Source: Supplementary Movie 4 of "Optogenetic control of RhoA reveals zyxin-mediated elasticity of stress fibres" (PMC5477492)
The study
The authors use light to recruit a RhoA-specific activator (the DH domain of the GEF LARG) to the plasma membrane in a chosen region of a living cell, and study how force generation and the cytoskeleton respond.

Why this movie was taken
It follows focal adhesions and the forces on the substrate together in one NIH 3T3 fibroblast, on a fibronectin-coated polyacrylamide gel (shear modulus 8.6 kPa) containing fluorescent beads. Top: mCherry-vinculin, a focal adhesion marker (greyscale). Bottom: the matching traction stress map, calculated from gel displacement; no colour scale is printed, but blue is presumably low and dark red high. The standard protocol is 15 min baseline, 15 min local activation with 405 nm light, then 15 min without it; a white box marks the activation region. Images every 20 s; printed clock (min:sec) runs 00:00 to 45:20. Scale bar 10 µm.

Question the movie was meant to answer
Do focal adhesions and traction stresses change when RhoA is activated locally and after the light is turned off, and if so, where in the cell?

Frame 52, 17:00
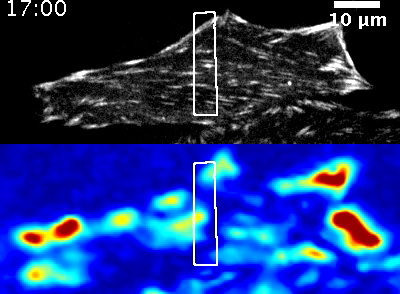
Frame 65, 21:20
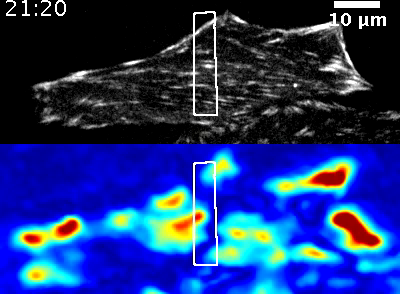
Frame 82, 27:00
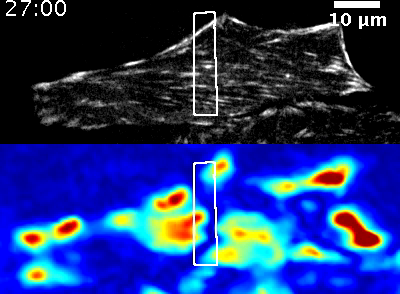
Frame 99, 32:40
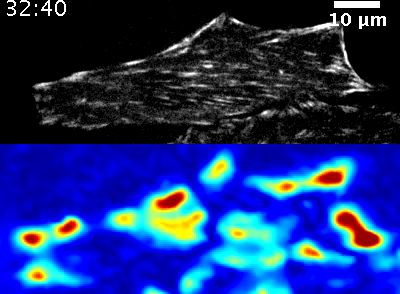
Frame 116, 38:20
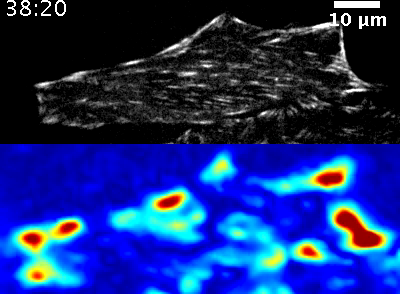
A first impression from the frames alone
The side whose plaques move more shows weaker traction and recovers less, as if its adhesions slip or yield. Seen: plaques converge on the strip by about 0.5 µm on the left and 0.9 µm on the right by 30:40, yet the left flank has the higher, sharper traction peaks and the right a weaker, broader field. After the light ends, the left plaques return almost fully and the right ones only about a third. Established: a plaque that only rides on an elastic gel moves by the local gel displacement, and returns with it. Inference: larger motion over lower peak stress, followed by poor recoil, suggests right-side plaques slide over the gel or are carried by fibres that lengthen or rebuild, while left-side plaques are firmly clutched. One pulse would then test two mechanical states in one cell. Caveats: a broad stress field can also produce large displacement, and the right half already crept inward before light.

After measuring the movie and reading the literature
Uneven adhesion recoil, largely explained by earlier creep
In one fibroblast made to contract along a lit strip, the 8 tracked adhesions on the right moved further and stayed more displaced than the 7 on the left, but they were already creeping that way before the light, which could account for the unrecovered part, while slip over the gel could not be tested.

The decisive test for slip, comparing each plaque with the beads beneath it, could not be run, because the movie holds only finished stress maps. Everything below comes from one cell and one pulse.

When light makes a strip of this fibroblast contract, adhesions on both sides are pulled toward it and then recoil. The first reader saw right-hand plaques move further over weaker traction and return less, and suggested that they slip while the left ones hold.

The raw pattern is there. Right plaques (n=8) moved 0.75 µm and ended 0.47 µm displaced; left ones (n=6) moved 0.50 µm and came back past their start. The left field is sharper. But the recoil distances do not differ significantly (p=0.24), and 4 of 8 right plaques returned at least half way, against 6 of 7 on the left.

Before the light, 7 of 8 right plaques were already creeping toward the strip, which the reader named as a refuter. If half of that rate continues, the differences in light-phase motion, recoil and end position disappear in all five filter settings; at full rate they reverse. The half rate is my choice after the fact, and creep had faded by the end of the movie. A check without that choice is that each plaque's own baseline creep predicts how far it stays displaced (Spearman 0.66, n=15). So creep is sufficient for the unrecovered part, not proven to cause it.

One result goes the other way. Between 3 and 7 min of light the right plaques moved 0.39 µm and the left 0.15, and half-rate creep does not remove this (p=0.005 to 0.07 over settings). An elastic model also predicts less gel motion than plaque motion, on both sides and more so on the right. Smoothing, assumed force directions and a slightly low strain energy weaken that comparison, so slip is neither shown nor excluded.

Force looks similar on the two sides: summed traction rose by about 92 and 80 kPa µm² and fell by about 65 and 61, although right plaques kept a little more of their gain. One other cell shows a comparable sharp-versus-broad field. Plaque asymmetry could not be tested elsewhere.

The paper shows these maps and one right-flank plaque that returns only partly, gives adhesion statistics for this cell without sides or displacement, and reports two classes of stress-fibre recoil. What is left as new is a small one-cell comparison of flanks.

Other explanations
1. Right plaques slip more over the gel, left ones are clutched (reader): about 0.2. For: modelled gel motion under right plaques 0.157 µm against 0.75 raw, 0.29 after full creep subtraction; excess at 3-7 min; right creep before light under nearly flat traction suggests sliding or treadmilling that predates the pulse. Against: left plaques exceed the model too, 0.214 against 0.50; the model assumes force directions, and a 0.86 µm bead grid smooths motion under small plaques. Its strain energy, 0.092 to 0.125 pJ, is below the plotted ~0.115 to 0.15 pJ, so it may underestimate gel motion.
2. Right-hand stress fibres flow or rebuild: about 0.15. For: the paper reports strong- and weak-reversal fibres. Against: no actin channel here; with creep removed at half or full rate the right recoils as far or further.
3. Rigid image drift alone: about 0.05. Against: some plaques, e.g. (208,65) and (139,71), moved under 0.1 µm in the baseline. Traction centroids could not settle it.

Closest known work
Nearest: PMC5477492 (opened), the source: heterogeneous stress-fibre recoil and one incompletely returning right plaque. Left as new: only the plaque-by-plaque comparison of flanks in one cell, and that baseline creep predicts the residual.
PMC6299284 (opened, passages): fibroblasts fail to recover baseline traction after stretch; authors suggest plastic deformation or adhesion slip. Same idea of irreversibility; external stretch, and adhesions not tracked in passages read.
PMC5309899 (opened, passages): optogenetic RhoA in MDCK cells; raising contractility does not systematically change adhesions; no flank comparison.
PMC9989885 (opened, passages): traction returns to a set-point after optogenetic activation; its asymmetry is in time, not space.
PMC11217342 (abstract only): adhesions slide centripetally after a local traction rise, then disassemble.

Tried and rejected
Block tracking: low correlations late; replaced by plaque tracks. Unfiltered tracks contain jumps. Rigid drift alone: contradicted by near-stationary plaques. Full-rate creep subtraction: reverses the order of the sides, so it cannot be taken as exact. Quarter-rate: leaves a residual difference in some settings. Traction centroids as drift marker: shift 1-3 px or more as fields change shape. Automatic tracking in zyxin and myosin movies: too few survivors; zyxin kymographs also suggest pre-light creep on one side, by eye. Vinculin-half mean signal falls by about half, limiting late tracking.

